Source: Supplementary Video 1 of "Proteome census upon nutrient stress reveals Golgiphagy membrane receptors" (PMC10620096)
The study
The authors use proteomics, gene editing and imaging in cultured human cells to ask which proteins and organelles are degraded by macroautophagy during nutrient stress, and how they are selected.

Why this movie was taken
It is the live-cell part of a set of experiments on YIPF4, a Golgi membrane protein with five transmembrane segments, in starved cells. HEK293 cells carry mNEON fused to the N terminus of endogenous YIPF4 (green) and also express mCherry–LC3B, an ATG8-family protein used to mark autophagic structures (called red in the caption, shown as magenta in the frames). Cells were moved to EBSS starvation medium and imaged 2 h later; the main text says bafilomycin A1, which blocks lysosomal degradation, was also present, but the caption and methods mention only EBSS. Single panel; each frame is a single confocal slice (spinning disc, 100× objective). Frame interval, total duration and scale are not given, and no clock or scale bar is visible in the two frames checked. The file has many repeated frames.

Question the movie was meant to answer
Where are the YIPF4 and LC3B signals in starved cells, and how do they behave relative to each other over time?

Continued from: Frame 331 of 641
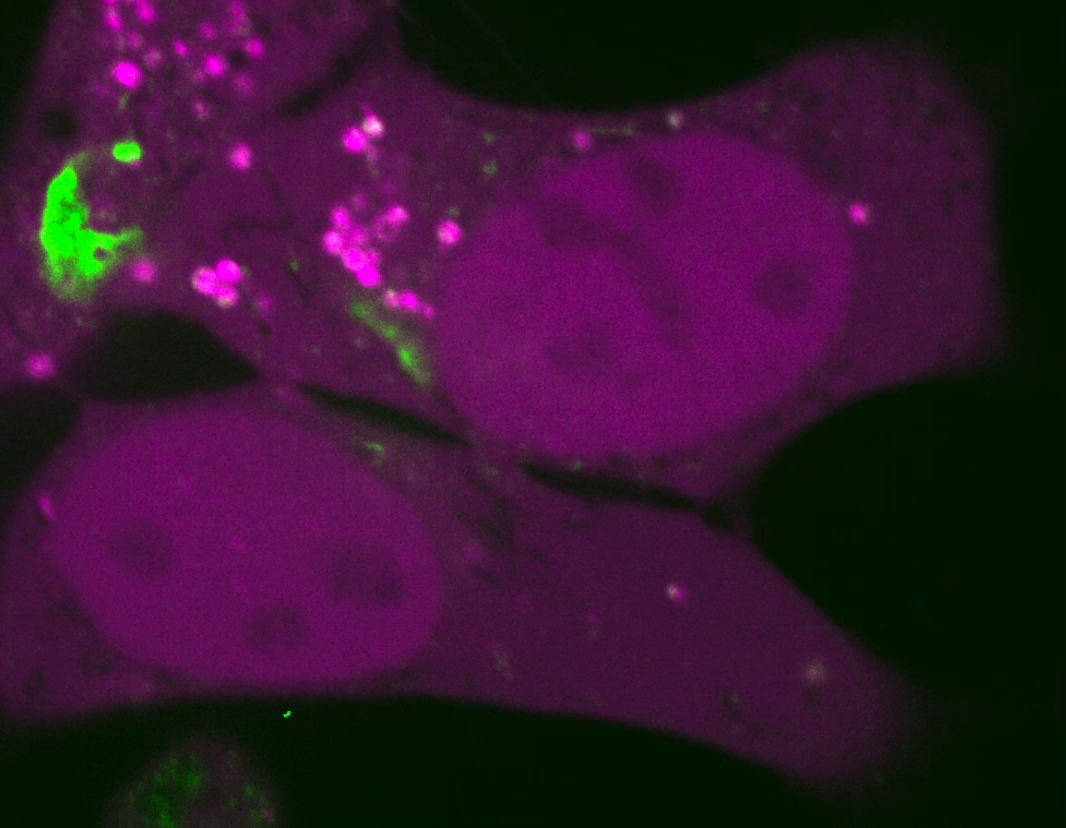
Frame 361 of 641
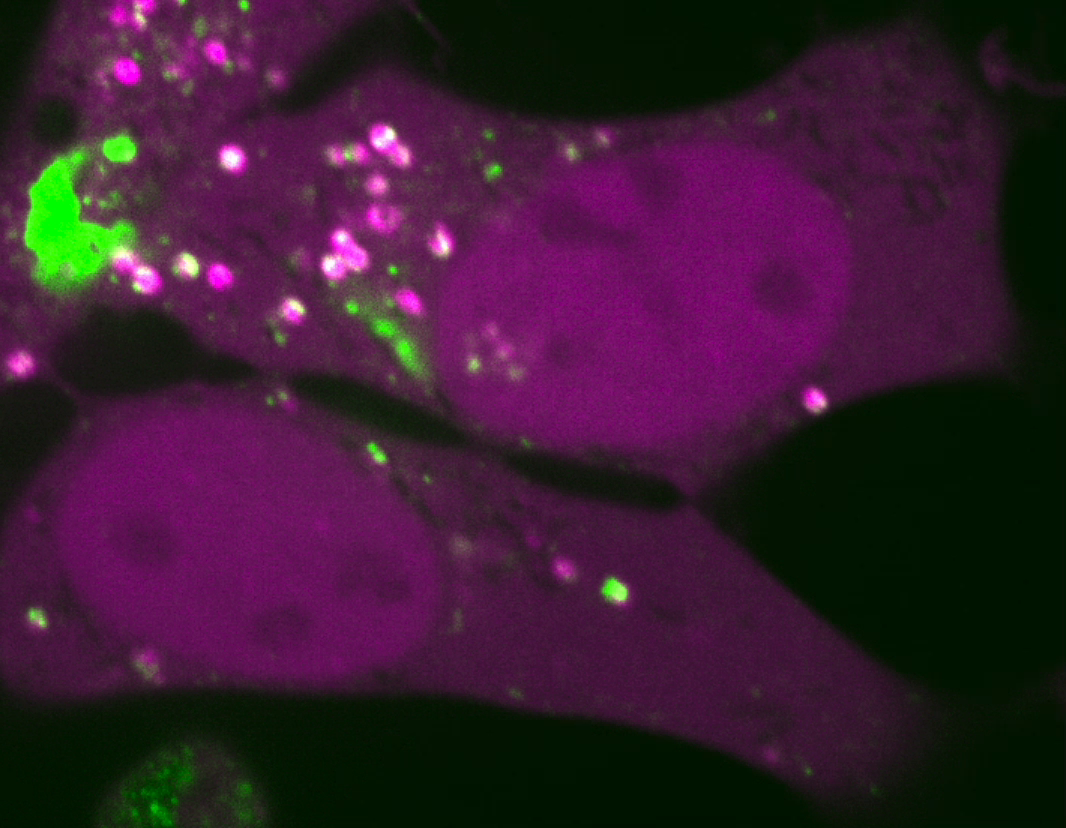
The cells are not refilling their autophagic bodies with YIPF4. Every structure brightens or shifts in one step and then holds still, so the recording has almost certainly restarted.

The opening state shows that the bodies differ in cargo before any imaging loss within this recording. Beside the Golgi mass, a body with a bright off-centre YIPF4 patch sits next to one that is almost entirely LC3B. Bleaching during the movie cannot create that difference, which probably reflects uneven capture or earlier lysosomal processing, although a single slice may miss some cargo.

Outside the autophagic bodies, a YIPF4-positive pair of puncta beside the lower nucleus, without clear LC3B, is bright at the opening; a much fainter YIPF4 structure lies there at the end. That weakens dimming as a sign of autophagic turnover. The Golgi mass is nearly solid at the opening, so its later gaps probably emerge as saturated YIPF4 signal falls, and need not mean fragmentation.

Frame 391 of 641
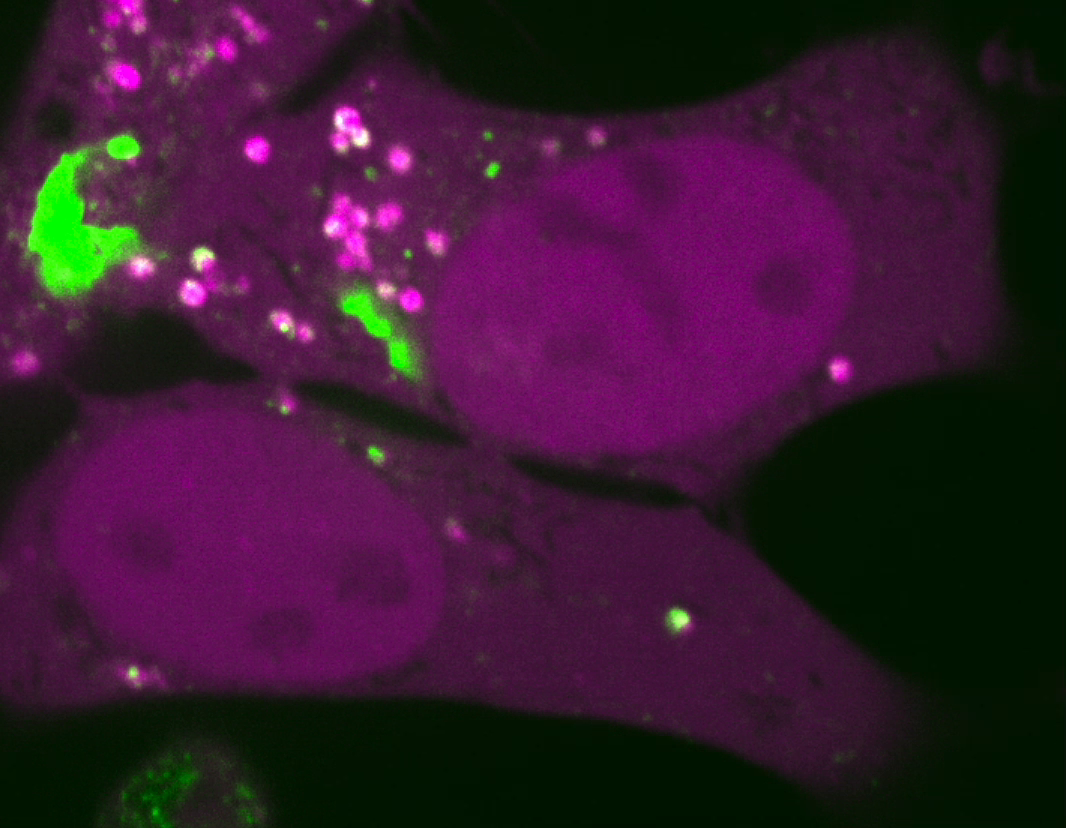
Autophagic bodies redistribute in one step while several keep YIPF4, replaying the first jump of the sequence. The lower cell's YIPF4-rich body moves toward the cell margin with LC3B still present; YIPF4 is too bright there to show how LC3B is arranged. Its LC3B-rich neighbour is no longer recognisable; it may have left the plane, moved or joined this body.

The isolated body near the Golgi mass again loses most of its YIPF4 yet keeps bright LC3B. Meanwhile the elongated piece brightens into a beaded ribbon, probably more of a Golgi stretch entering the slice. General mNEON bleaching cannot explain both changes. Acid quenching or turnover could act in the isolated body, but a YIPF4 core turning out of the slice remains possible.

The bodies over the upper nucleus now fade to a faint haze while YIPF4 puncta beside the lower nucleus persist. Structures therefore leave view at different steps, probably through motion as well as focus.

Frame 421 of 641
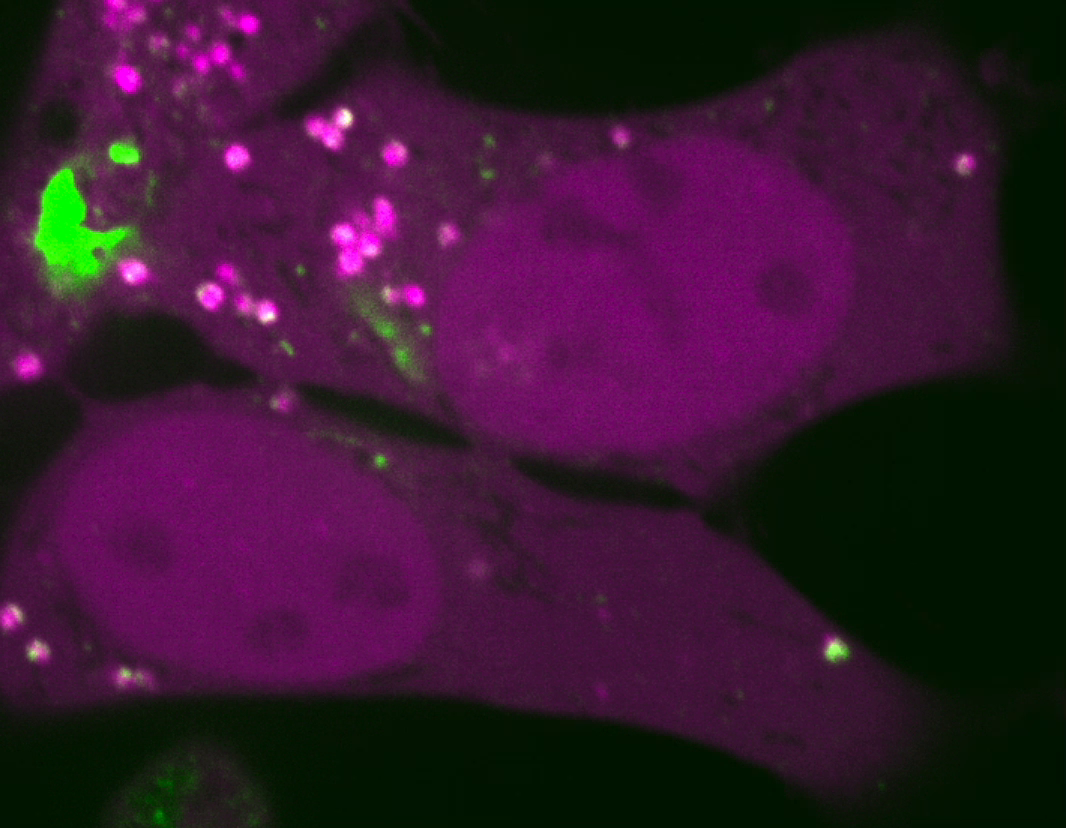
Autophagic bodies keep redistributing, and some come into view already loaded with YIPF4. This replays the second jump of the sequence, followed by repeated images. The lower cell's body reaches the cell edge with YIPF4 and LC3B still paired. On the far side of that cell's nucleus, two bodies carrying both signals appear. They most likely entered the plane or field, since capture of new cargo would not show both complete in one step.

A YIPF4-rich body near the Golgi mass is no longer recognisable, while an LC3B-rich body with little YIPF4 lies nearby. Loss of YIPF4 from one body, or replacement by another, would look the same. The elongated Golgi piece also fades, but nearby bodies gain no matching YIPF4, so capture is not supported.

Along the upper cell's far margin, an LC3B body now appears well away from where one lay before. It carries some YIPF4. One body may have climbed the margin, but no intermediate position is seen, so that path and any motor-driven run remain a guess.

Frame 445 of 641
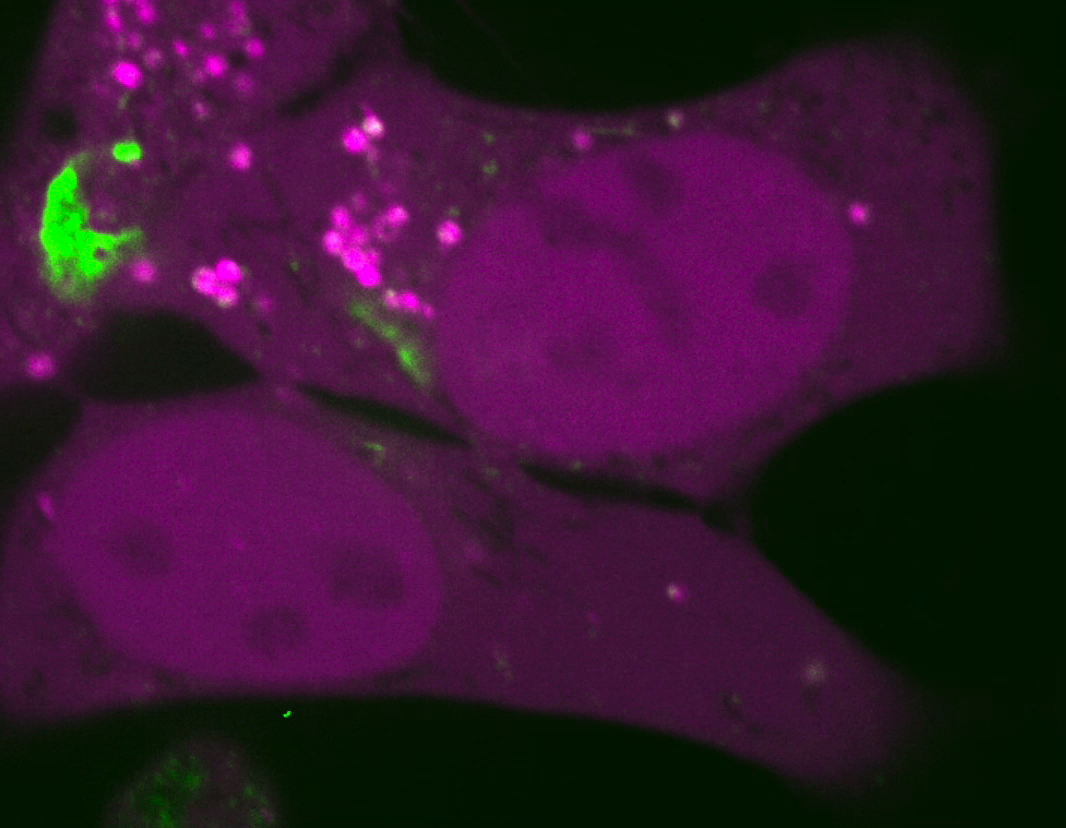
Autophagic bodies crowd together while keeping different amounts of YIPF4, replaying the sequence's last jump. Beneath the Golgi mass, four loosely strung bodies become a tight trio plus a faint fourth. The trio's members keep separate outlines, so clustering without completed fusion fits best. One carries a YIPF4 patch at its edge and another is almost all LC3B. Neighbours may have swapped places in the jump, so loss of YIPF4 from any one of them cannot be followed.

The LC3B body now at the upper cell's nuclear edge shows only faint YIPF4 to one side; whether it is the YIPF4-containing body seen at the far margin before is uncertain. The body touching the Golgi mass dims in both signals, and those beside the lower nucleus vanish, favouring movement out of the slice over selective YIPF4 degradation. The elongated YIPF4 piece and the rounded cell each lose only about a tenth of their signal, less than many LC3B bodies. Quenching could add to the bodies' loss, but focus, exchange of bodies and bright LC3B darkening weak YIPF4 also could.

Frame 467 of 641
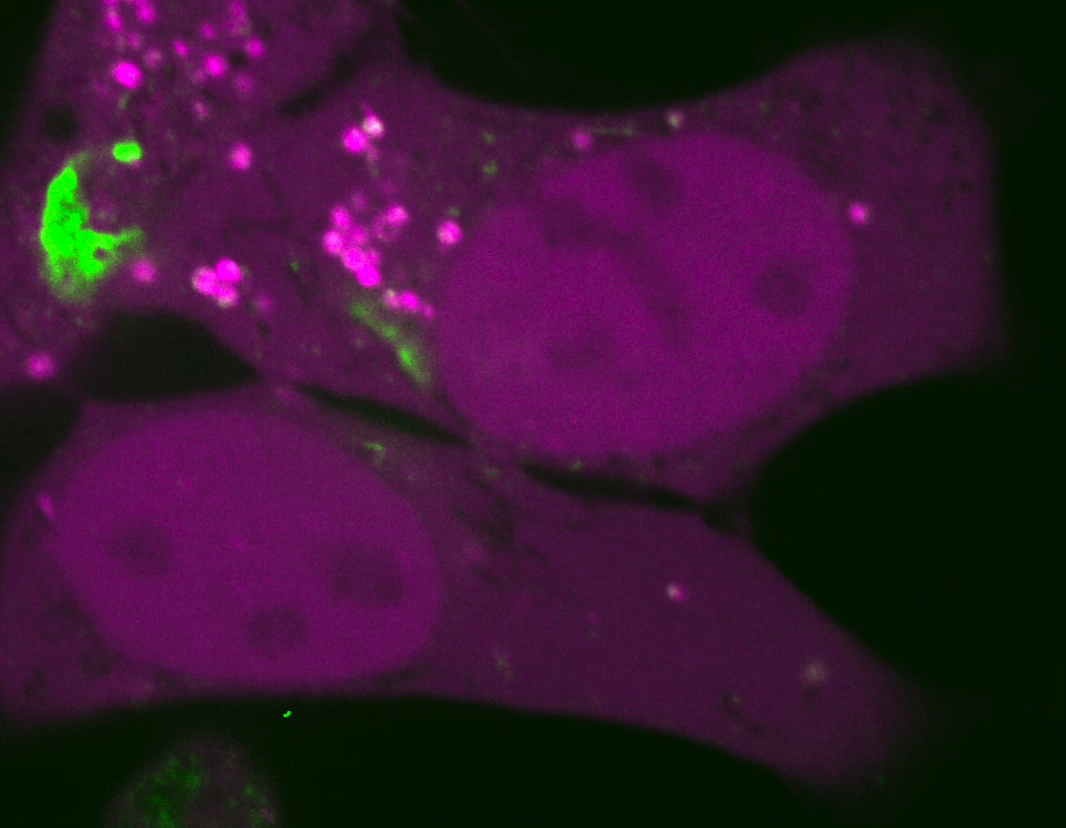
The cells show no new behaviour here: every autophagic body, the Golgi mass and the elongated YIPF4 piece stay exactly in place, so this is one recorded moment held on screen. The stillness therefore says nothing about whether the bodies are tethered or have stopped moving, and the unchanged YIPF4 says nothing about its stability in them.

The held moment does show that YIPF4 is not always centred within LC3B. In the small body midway along the lower cell, the two signals overlap broadly, with YIPF4 slightly to one side. An off-centre piece of Golgi membrane inside an autophagosome could look like this, but so could a YIPF4 vesicle docked outside. If the two markers were imaged one after the other, movement between exposures could also offset them. This body supports close association, but not enclosure on its own.

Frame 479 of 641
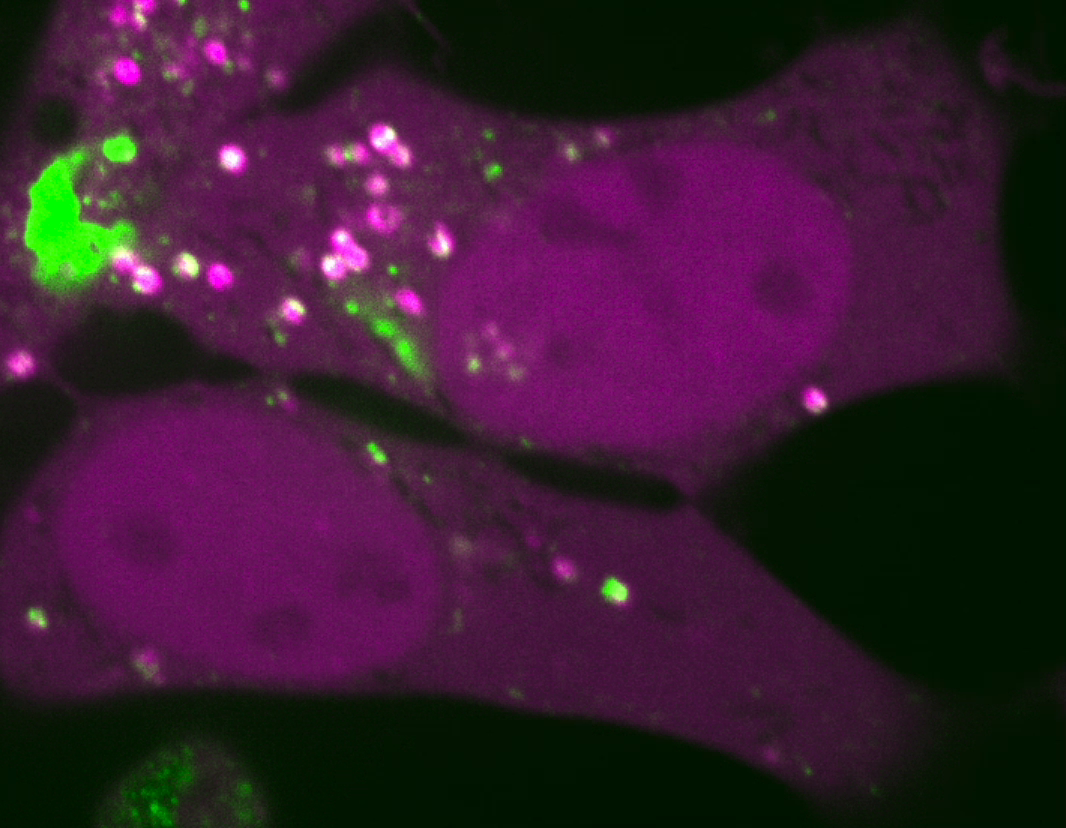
The cells are not reloading their autophagic bodies with YIPF4: the Golgi mass, the bodies and the neighbouring rounded cell all regain signal in one step and then hold still, so the recording has restarted and adds no new event.

The opening state does show varied LC3B arrangements. Most bodies between the Golgi mass and the upper nucleus look filled with LC3B, but one has a paler centre, as if LC3B lies mainly around its edge. The hollow one could be an autophagosome with LC3B on its membrane, while filled ones could be autolysosomes, where acid-resistant mCherry collects. This is a guess: the bodies are near the resolution limit, and LC3B saturates in the brightest ones, which could hide a rim.

YIPF4's N terminus faces the cytosol (PMC11250848), so capture would place mNEON inside the autophagosome, exposed to acid after lysosome fusion. mNeonGreen dims in acid, with a pKa near 5.7 (PMC6508812). The bodies still bright with YIPF4 have therefore probably not acidified strongly, either because they have not fused or because bafilomycin was present.

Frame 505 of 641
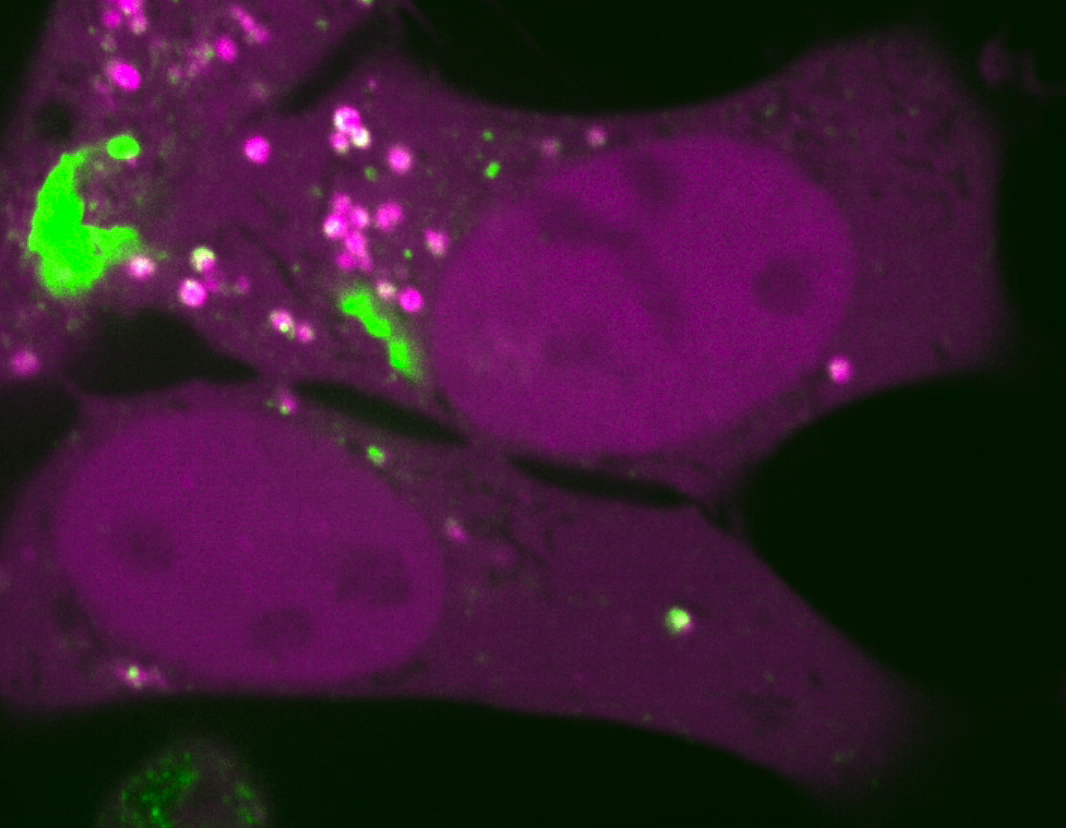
Autophagic bodies regroup in one step while most keep their YIPF4, probably replaying the sequence's first jump. The hollow-looking body between the Golgi mass and the upper nucleus, if it is the same one, now looks filled with LC3B. My suggestion that hollow and filled bodies mark autophagosomes and autolysosomes is therefore weaker, since a shift through the slice could change the appearance.

In what is probably one body midway between the Golgi mass and the elongated YIPF4 piece, a broad YIPF4 cap gives way to a compact spot on another side. Enclosed Golgi membrane could have turned with the body, but the YIPF4 punctum previously lying just outside could instead have docked there. One jump cannot tell these apart.

Nearby, another body keeps its YIPF4-rich side, while the isolated body loses most of its YIPF4 and the Golgi mass stays saturated, so cargo signal does not change uniformly.

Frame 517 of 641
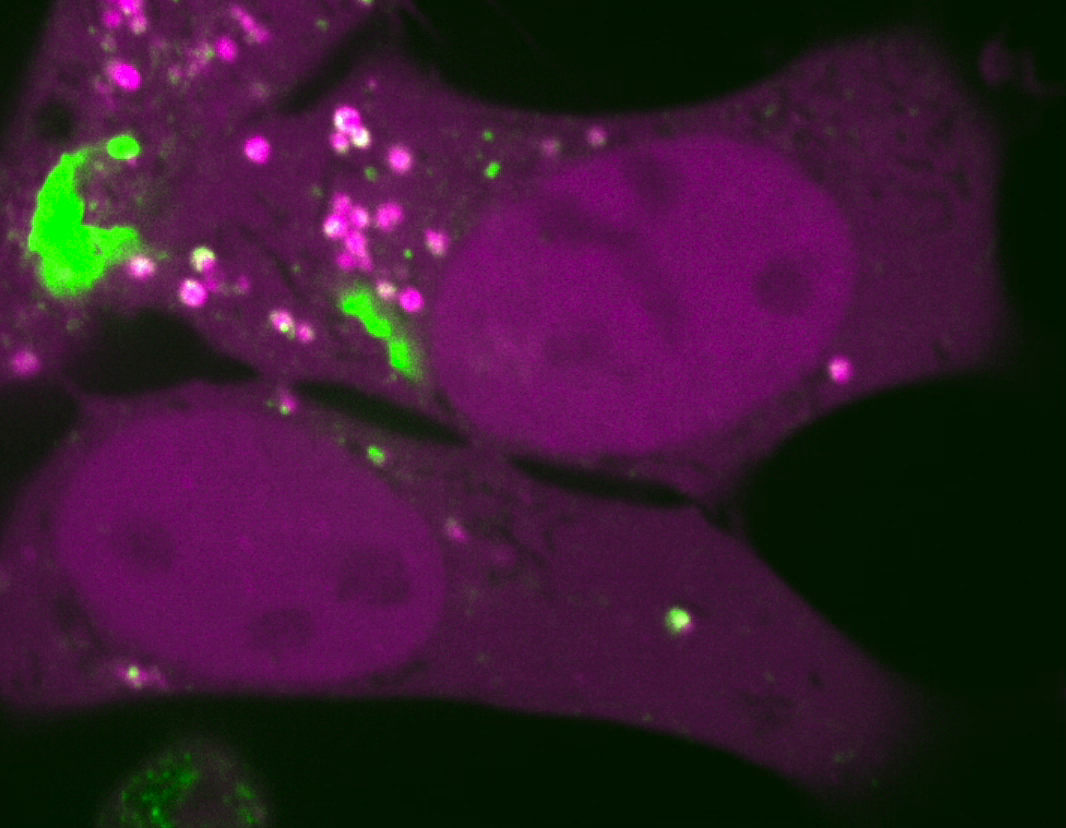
The cells show no new behaviour: the autophagic bodies, Golgi mass and elongated YIPF4 piece all keep their places and signal, so this is one recorded moment held on screen. It says nothing about tethering, motor activity or the stability of captured YIPF4.

The held moment does show that closeness to the Golgi does not predict cargo. Beside the upper end of the elongated piece, one body carries YIPF4 while its neighbour is almost all LC3B, so signal spreading from bright Golgi membrane cannot alone explain the overlap. Uneven capture or different processing stages could.

LC3B cannot be read in the brightest Golgi membrane, because strong YIPF4 drives the displayed LC3B as low as the empty background. Along the dimmer margins of the Golgi mass and the elongated piece, LC3B only matches the surrounding cytosol, so no LC3B coat is evident there. Discrete LC3B bodies beside the Golgi would suit piecemeal capture, but no membrane is seen leaving the Golgi for a body here.

